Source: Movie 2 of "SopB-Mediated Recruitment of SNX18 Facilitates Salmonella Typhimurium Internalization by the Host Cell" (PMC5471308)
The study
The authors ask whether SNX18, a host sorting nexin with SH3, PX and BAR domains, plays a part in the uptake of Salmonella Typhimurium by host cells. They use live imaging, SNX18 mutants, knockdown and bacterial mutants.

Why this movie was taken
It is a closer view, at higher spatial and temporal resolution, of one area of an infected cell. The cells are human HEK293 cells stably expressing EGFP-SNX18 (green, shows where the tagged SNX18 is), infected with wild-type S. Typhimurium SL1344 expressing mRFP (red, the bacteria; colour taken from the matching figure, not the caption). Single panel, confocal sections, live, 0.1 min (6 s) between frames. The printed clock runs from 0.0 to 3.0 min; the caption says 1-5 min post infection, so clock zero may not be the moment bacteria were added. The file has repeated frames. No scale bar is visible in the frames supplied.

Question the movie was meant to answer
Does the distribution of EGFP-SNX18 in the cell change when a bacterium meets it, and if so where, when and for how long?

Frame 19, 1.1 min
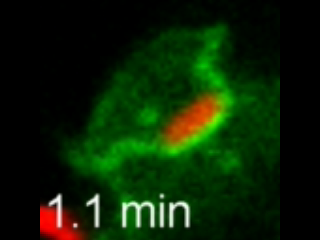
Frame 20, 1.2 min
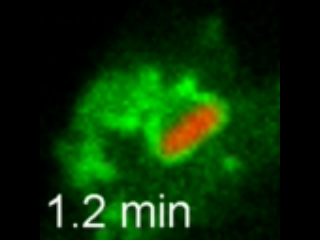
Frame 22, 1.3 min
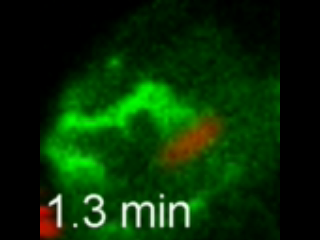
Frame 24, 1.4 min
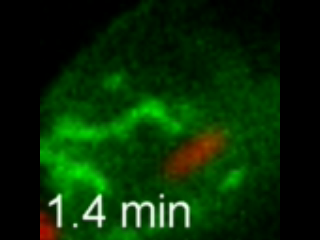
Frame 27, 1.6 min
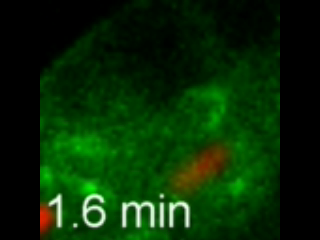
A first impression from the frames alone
Successive SNX18 accumulations move outward from the bacterium, and the last persists far longer. Seen: strong signal lies at the bacterium (1.1-1.2 min), in nearby folds (1.3-1.4 min), nearly disperses by 1.6 min, then returns on the front and margin from 1.7 min to the end. The first two last seconds and the last more than a minute. Inference: this could be an outward-spreading or repeatedly excited lipid/actin activity with different off-rates at each site, rather than one recruitment event. The pause at 1.6 min with the bacterium still visible argues against simple defocus, though changing membrane geometry remains possible.

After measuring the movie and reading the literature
Bright cell edge after bacterial entry proves ambiguous
In one filmed entry event a host protein flashes around a Salmonella, then in the closing folds, and then a bright cell edge appears; the first two steps are already published, and the cause of the bright edge could not be settled.

The tests that would decide the first reader's idea, a co-imaged membrane marker and FRAP, cannot be run on this movie. What follows rests on one entry event, with one cell each for Movie 3 and R303Q.

When Salmonella enters, the cell surface rises into a ruffle, wraps the bacterium and seals. After removing duplicates, SNX18 around the bacterium is above 1.8 times median cell green only at 1.1 and 1.2 min. Fold signal then dominates. The first two phases overlap: at 1.1 min the line already runs into the ruffle arms. Signal dips by 1.6 min but not to zero, and a margin signal lasts from about 2 min to the end. No front was seen travelling from fold to margin; the margin appears with a new dark area, probably outside the cell, since a bacterium later appears in it. Coat loss is larger than the drop in red, so simple defocus does not explain it, though the section is changing.

The cause of the margin is unresolved. In R303Q, which cannot bind phosphoinositides and which the authors call unchanged, I see no coat or folds, but an edge band develops, 1.66-1.86 times inside cytosol from frame 15, with integrated excess overlapping wild type. That suggests shape contributes. Against this, wild type from 2.1 min is 1.86-2.03, never below the R303Q maximum, and its band is narrower. Early edges are flat, and the authors report Rac1 ruffles without SNX18. Real membrane binding remains about as likely.

Coat then folds occurs in 2 of 2 close wild-type movies, though the Movie 3 distance is inflated by a fading red mask. The full sequence was found in 0 of 5 other movies, most of which could not test it. Movie 6 shows no late margin, but ends early and carries competing probes.

The paper reports the first two steps in words and in Fig 3A, which stops at 1.5 min. Fig 2B plots minutes-long membrane enrichment, and Fig 3B shows an SNX18 edge outlasting the vacuole ring. The nearest outside paper opened, PMC3136525, has lipid probes on Salmonella ruffles but no SNX18. Searches found no repeated SNX18 pulses.

Conclusion: an entry sequence largely published, followed by an edge of uncertain origin. The wave or repeated-excitation reading is not supported; site-specific off-rates are untested.

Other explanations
A. Within the best explanation (75% in all, split about evenly): (i) real plasma-membrane binding for minutes, as published: Fig 2B shows a peak near 1-1.5 min then a fall over minutes; Fig 3B shows an SNX18 edge outlasting the vacuole ring, with no matching burst of the WGA membrane label, by eye. Against: the R303Q band. (ii) Shape and cytoplasm thickness: evidence above.
B. Outward-spreading or repeatedly excited lipid/actin activity with site-specific off-rates (about 8%). For: dip and return, a strong return in the ridge measure; Fig 8A and B keep SNX18 integrated density at about 2.1 and 1.6 at 2.0 min. Against: no travelling front, late phase tied to a new edge; in the Akt-PH column of Movie 6 SNX18 fades while Akt-PH stays at the edge. That is a weak test, because the authors say the probes compete with SNX18.
C. Second stimulus from another bacterium (about 5%). For: one lies at lower left from 1.1 to 1.8 min. Against: the margin is not centred on it.
D. Section change accounts for the dip and return (about 10%). For: red and cytosol levels change throughout. Against, for coat loss only: red falls to 63% while ring excess falls from 0.84 to 0.25 (about 30%), then 0.06.
E. Display, saturation or duplicates (about 2%): few pixels reach 250 (at most 37); duplicates removed.

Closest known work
PMC5471308 (source, opened) is the nearest: same protein, cells and movie; reports ruffle and vacuole recruitment, vacuole loss and minutes-long membrane enrichment. Left as new: only separate lifetimes for coat, fold and margin, from one event, and the R303Q edge band in one cell.
PMC3136525 (opened, passages): SopB-dependent recruitment of Akt-PH and TAPP1-PH to Salmonella ruffles in HeLa; same lipid basis, no SNX18 and no pulses in the passages read.
PMC2966440 (opened, passages): SNX18 raises macropinosome number and is on early macropinosomes; no Salmonella timing in the passages read.
PMC8355319 (search abstract only): PI3K activity through ruffles during macropinosome formation.
PMC8590015 (search abstract only): Phafin2 transiently recruited to new macropinosomes.

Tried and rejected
Distance of signal from the bacterium as proof of late outward travel: rejected, because the bacterium moves away. Depth profile from a segmented edge: unstable reference zone; replaced by line profiles, first in a check (R303Q 1.60-1.76 from frame 15, wild type 1.05-1.90) and then with a deeper reference; the values depend on the reference chosen. Percentile contrast: R303Q frame 1 at 2.68 looks out of line with its flat profile, so not used; by that measure wild type (2.41-3.67) is above later R303Q (1.70-2.10), which goes against the shape reading. Movie 3 distance: the red mask shrinks from 1350 to 270 px from 0.6 to 0.9 min, which inflates the outward shift (0.99 to 0.17 near bacteria); the order was also seen by eye. Movie 1 ridge count (402 to about 1000 px) mixes cells and contacts. Movie 6, Btk column: SNX18 stays as a compact spot to 1.2 min, not a margin.

